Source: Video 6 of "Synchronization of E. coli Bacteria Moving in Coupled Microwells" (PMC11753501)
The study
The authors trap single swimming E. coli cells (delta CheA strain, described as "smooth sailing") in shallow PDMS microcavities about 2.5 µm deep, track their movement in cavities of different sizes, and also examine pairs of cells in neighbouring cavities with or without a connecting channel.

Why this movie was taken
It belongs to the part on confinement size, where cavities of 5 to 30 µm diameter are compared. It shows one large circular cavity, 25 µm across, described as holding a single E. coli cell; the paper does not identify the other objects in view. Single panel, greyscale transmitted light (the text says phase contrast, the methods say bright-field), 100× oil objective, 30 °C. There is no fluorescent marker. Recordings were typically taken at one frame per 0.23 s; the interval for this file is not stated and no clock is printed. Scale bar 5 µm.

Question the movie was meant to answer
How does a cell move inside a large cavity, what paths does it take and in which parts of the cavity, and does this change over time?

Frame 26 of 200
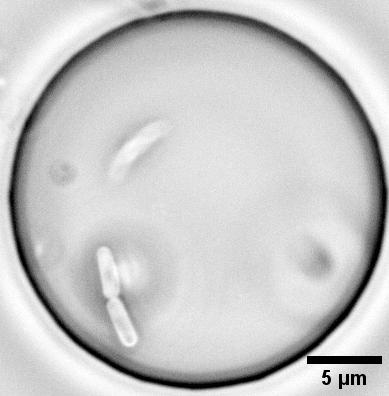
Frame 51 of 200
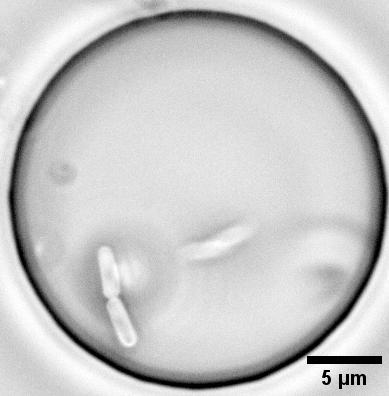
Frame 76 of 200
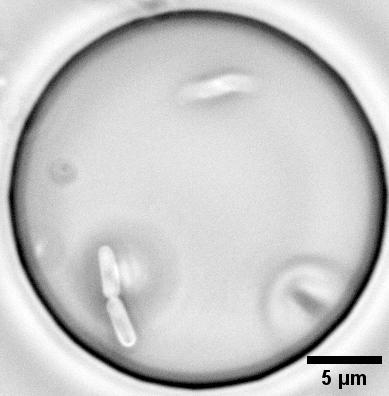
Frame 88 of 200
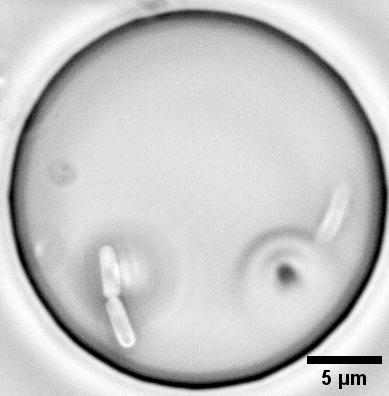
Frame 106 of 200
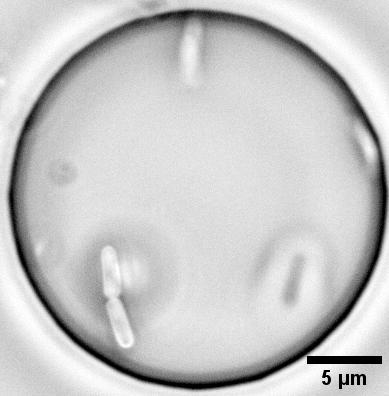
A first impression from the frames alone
One non-tumbling cell switches reversibly between tight interior circling and wall following. Seen: clockwise loops about 10 µm across (frames 3-104), wall following (106-135), one loop (137-141), wall following (142-150), then loops about 12 µm across (152-173). Before frame 104 it skims within about 3 µm of the wall several times without being captured. Inference: cavity size alone does not set the path. The same cell in the same cavity shows two metastable states, probably set by swimming height or approach angle. Averaging position over time would hide this. Its identity is least certain where paths overlap at frames 99 and 103.

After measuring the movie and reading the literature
A trapped swimmer alternates circling and wall following
One swimming E. coli cell in a 25 µm well alternates between circling in the middle and running along the wall, as the paper already reports and plots; here it was captured by the wall only on its two steep approaches, and what released it is not established.

What could not be tested comes first: swimming height, dwell-time distributions and the cause of each switch. This is one cell with two captures and two exits.

The observation holds. The cell can be followed without a gap from frame 1 to 174, with hand-set points where it passes other objects. It makes about ten clockwise loops roughly 10 µm across, is captured by the side wall at 105-106, follows it to 135, leaves for one loop, is recaptured at 142, leaves at 150-152 and loops slightly wider. On the wall it moves about a quarter less per frame. Drift is negligible. The feared swap at 103 is not supported: a second swimmer enters at 101-102, the two cross, and each keeps its heading.

The source paper already says this. Its text describes interior spiralling alternating with wall swimming and cites this movie. Fig S11a appears to plot this very track and Fig 2a a similar one. In the 30 µm movie 1 of 3 cells is seen making a brief interior crossing; the 8 µm cell was at the wall in every frame viewed.

The inference is partly right. The same cell in the same well takes both paths, so size alone does not fix the path at each moment. Approach angle fits: this cell was captured on its two steep approaches (68° and 74°) and on none of eight shallower ones (9-34°), and the second swimmer's capture was steep too. But most shallow passes never touched the wall, so angle and contact cannot be separated. Two wall episodes do not establish "metastable states".

One caution is added. Swimmers cross the well's outline in both directions, so this is not strictly a single-cell record. The exit at 136 happened as the cell reached an object at the wall, a coincidence of about 1 in 20 by a test chosen afterwards. Against that, another swimmer met the same object at 127-129 without turning inward, and the second exit had no visible obstacle. Before the first capture a two-frame turn was low but a three-frame turn was ordinary. A role for visitors is therefore possible for at most two of four switches and proven for none.

The simplest account is a surface circle-swimmer captured by and released from a curved wall. The nearest opened independent paper, PMC13078776, describes sidewall alignment on collision and escape by circling for E. coli in lanes. Comparing switch rates in 25 µm wells with and without visitors would settle the trigger.

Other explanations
1. Cell swap at 103: about 5%; positions and headings at 102-105 speak against it.
2. Intrinsic metastable states set by swimming height: about 15% as the main cause. Height cannot be read here; two wall episodes cannot show metastability.
3. Switching caused entirely by collisions: about 5%; 2 of 4 switches (capture at 142, exit at 150-152) had no visible partner.
4. Slow change of the cell's curvature: about 10%; 10-frame mean turn stays 33-41° through frames 5-94, but loops after 152 are slightly wider (32° per frame).
5. Drift or frame artefact: below 1%.

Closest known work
PMC11753501 (opened): the source; same alternation and same movie. Left over: approach angles for one cell and the caution about visiting cells.
PMC13078776 (opened, passages): nearest independent paper. E. coli in lanes show swimming along sidewalls, movement toward or away from them, and circular swimming, with alignment on collision and escape by circling. Same mechanism; differs in tumbling cells, straight lanes and a gradient.
PMC4438609 (abstract only): simulated E. coli circles near surfaces, curvature set by slip.
PMC7214458 (abstract only): E. coli crash onto walls in large channels and leave them in narrow ones.
PMC9683786 (abstract only): motility-state transitions of single confined algae.
Two limited searches for escape from or collision at a wall found no match for collision-triggered release.

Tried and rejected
Cell swap at 99 or 103 (not supported). Drift or repeated frames. Hidden obstacle at the second exit (none; the same measure shows the object at the first exit site). Curvature change before the first capture (none over frames 5-94). Collisions as the general cause (2 of 4 switches had no visible partner, and another swimmer met the same object without turning inward). First automatic track (discarded over frames 10-87).

